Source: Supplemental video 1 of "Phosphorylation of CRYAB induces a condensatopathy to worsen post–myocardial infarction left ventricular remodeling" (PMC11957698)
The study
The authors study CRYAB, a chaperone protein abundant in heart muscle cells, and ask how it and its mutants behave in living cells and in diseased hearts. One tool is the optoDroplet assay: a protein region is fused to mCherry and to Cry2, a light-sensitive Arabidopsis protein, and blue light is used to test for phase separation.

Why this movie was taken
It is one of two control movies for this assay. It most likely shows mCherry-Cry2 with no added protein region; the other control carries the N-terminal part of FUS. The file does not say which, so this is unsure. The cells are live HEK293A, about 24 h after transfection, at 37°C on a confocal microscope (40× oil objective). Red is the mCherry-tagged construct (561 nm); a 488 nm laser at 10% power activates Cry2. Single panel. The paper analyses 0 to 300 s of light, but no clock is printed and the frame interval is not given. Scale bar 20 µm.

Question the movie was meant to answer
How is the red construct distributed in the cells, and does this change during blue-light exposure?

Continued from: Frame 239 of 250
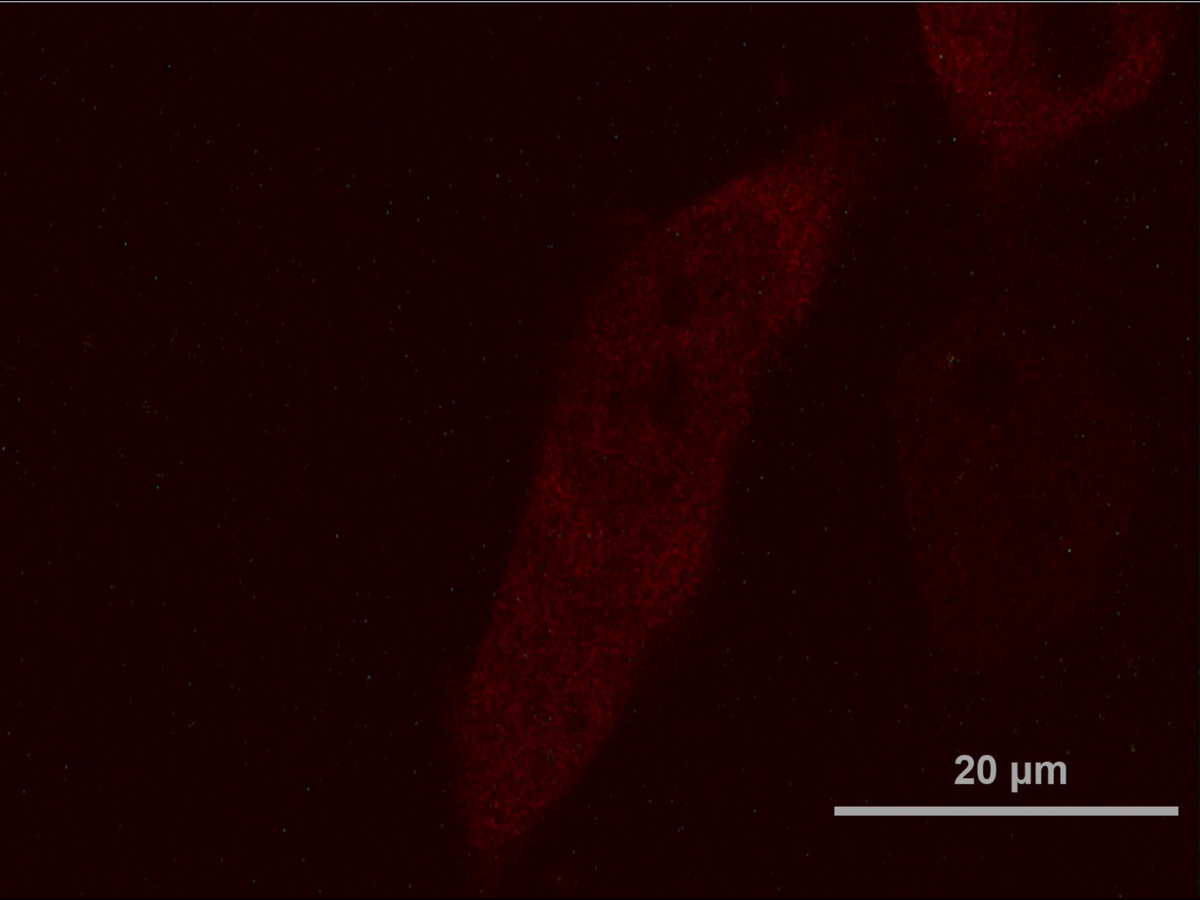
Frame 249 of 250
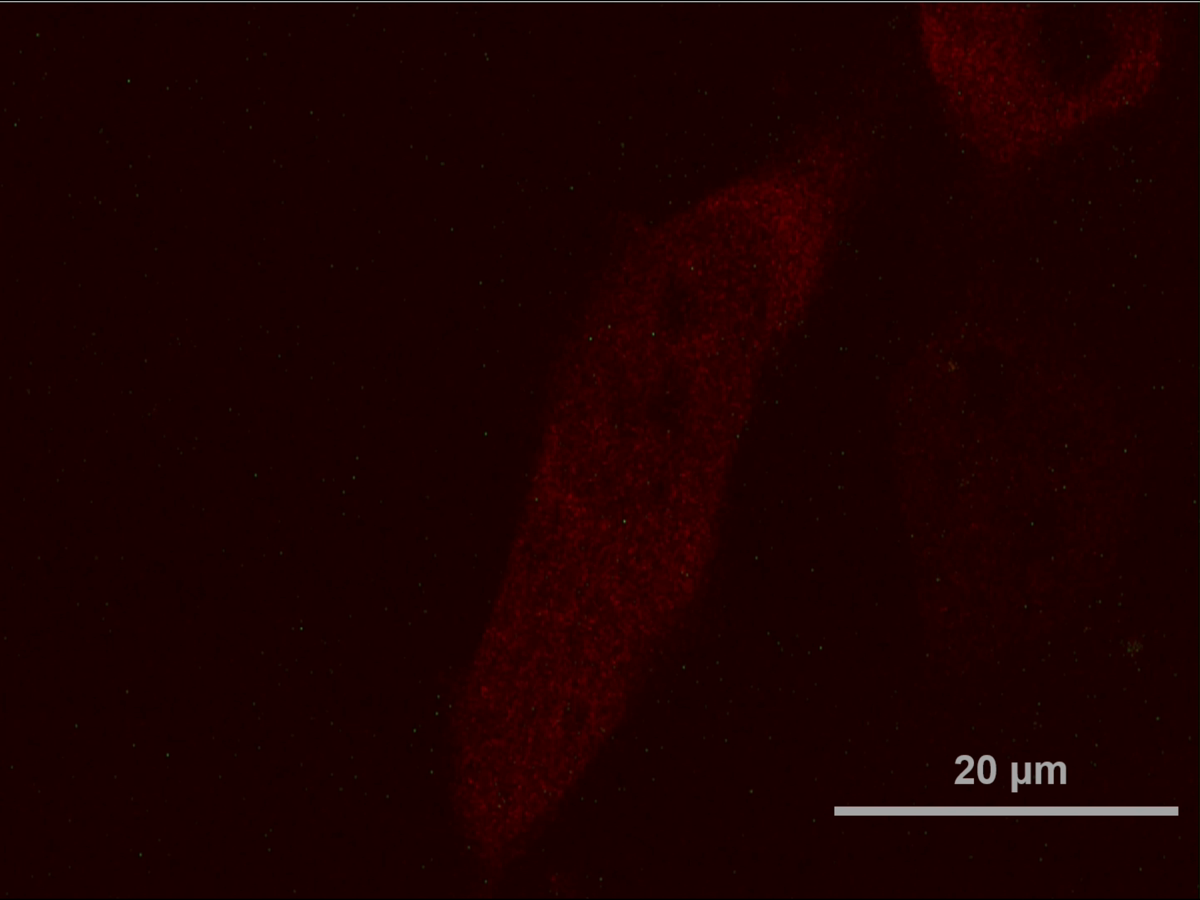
The construct ends the movie soluble, with no mCherry focus in any of the three cells that persists and grows. In the central cell, brighter cytoplasm caps the upper end of the nucleus, and the nucleolus-like patches still exclude the protein. Single images differ in how sharply they show the nuclear border, but the nuclear level is the same as at the start, so nuclear transport is not indicated. The dim neighbour's round dark spot persists, and the faint granule near its upper end keeps its place beside the larger dark area.

Over the whole movie, the protein stays spread through the cytoplasm, weaker in the nucleus and excluded from probable nucleoli, without drawdown of the diffuse pool. What changes is slow cell movement: the central nucleus has slid about 1 µm, and the edges of all three cells have shifted by about 1 µm in different directions. The lack of foci favours mCherry-Cry2 alone over FUS-N, because Cry2 without a self-associating partner probably forms only oligomers too small or short-lived to resolve. It does not prove the identity: low expression or weak activation could also prevent condensation, and the frames do not show when blue light was delivered.

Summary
These HEK293A cells express an mCherry-tagged construct, probably mCherry-Cry2. In other work, blue light excites Cry2's flavin and Cry2 self-associates; a self-interacting partner such as FUS-N can turn those oligomers into droplets. No clock is printed, so I give times as frames; the 250 frames hold about 66 separately acquired images.

At frame 1 the protein is dispersed: throughout the central cell's cytoplasm, at about four fifths of that level in its nucleus, and largely excluded from probable nucleoli. The upper neighbour expresses slightly more and the right-hand cell much less, as uneven transfection would produce. At frames 67, 151 and 211 there are still no foci. Bright bands along the lower nuclear border never round up and are probably cytoplasm beside the nucleus. At frame 249 the construct is still soluble and the diffuse pool has not dimmed. The lasting changes are slow movements: the central nucleus slides about 1 µm toward the cell's tail, a bright cytoplasmic cap widens behind it from about frame 151, and the edges of all three cells shift by about 1 µm. Image-to-image changes in nuclear contrast are within noise.

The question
The construct is diffuse in the cytoplasm, weaker in the central nucleus, and does not gather into condensates. No focus persists and grows in any of the three cells, and the small-scale graininess of the cytoplasm is the same at the end as at the start. The widening cap is not export, because the nuclear level stays constant. In the paper's Supplemental video 2, whose construct is not labelled, a cell that starts diffuse shows dozens of droplets by about its thirteenth acquired image, so the assay can give a clear positive. Elsewhere, mCherry-Cry2 alone also stayed diffuse or clustered little under blue light [PMC13604679, PMC5482817]. The result therefore favours mCherry-Cry2 alone over FUS-N, without proving identity. Illumination onset and frame interval are not shown, and weak activation, subthreshold expression or unresolved oligomers remain possible. The upper neighbour carries only about a tenth more construct, so it barely tests the threshold.

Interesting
The upper neighbour contains a dark area about 5 µm wide with about a tenth of its cytoplasmic signal. It is probably a vacuole, not the nucleus: it is small, lacks visible nucleoli, and resembles a 3 µm round dark area in the dim cell, where a second, smaller one appears around frame 172. Confidence is moderate. A DNA dye and a fluid-phase dextran would separate the two.

Probable nucleoli hold about a third of the nuclear signal throughout, perhaps because dense RNA and protein leave little room. Confidence is moderate. A fibrillarin or NPM1 marker would confirm identity, and free mCherry would test whether size matters.

Granules at the dim neighbour emit beyond mCherry. One at the cell's upper tip disappears by about frame 80, and the lower one moves almost 2 µm, mostly between frames 110 and 142. They may be autofluorescent lysosomes carried along microtubules, or dragged by the cell edge. Confidence is low to moderate. Untransfected cells, LysoTracker and nocodazole would separate these possibilities.

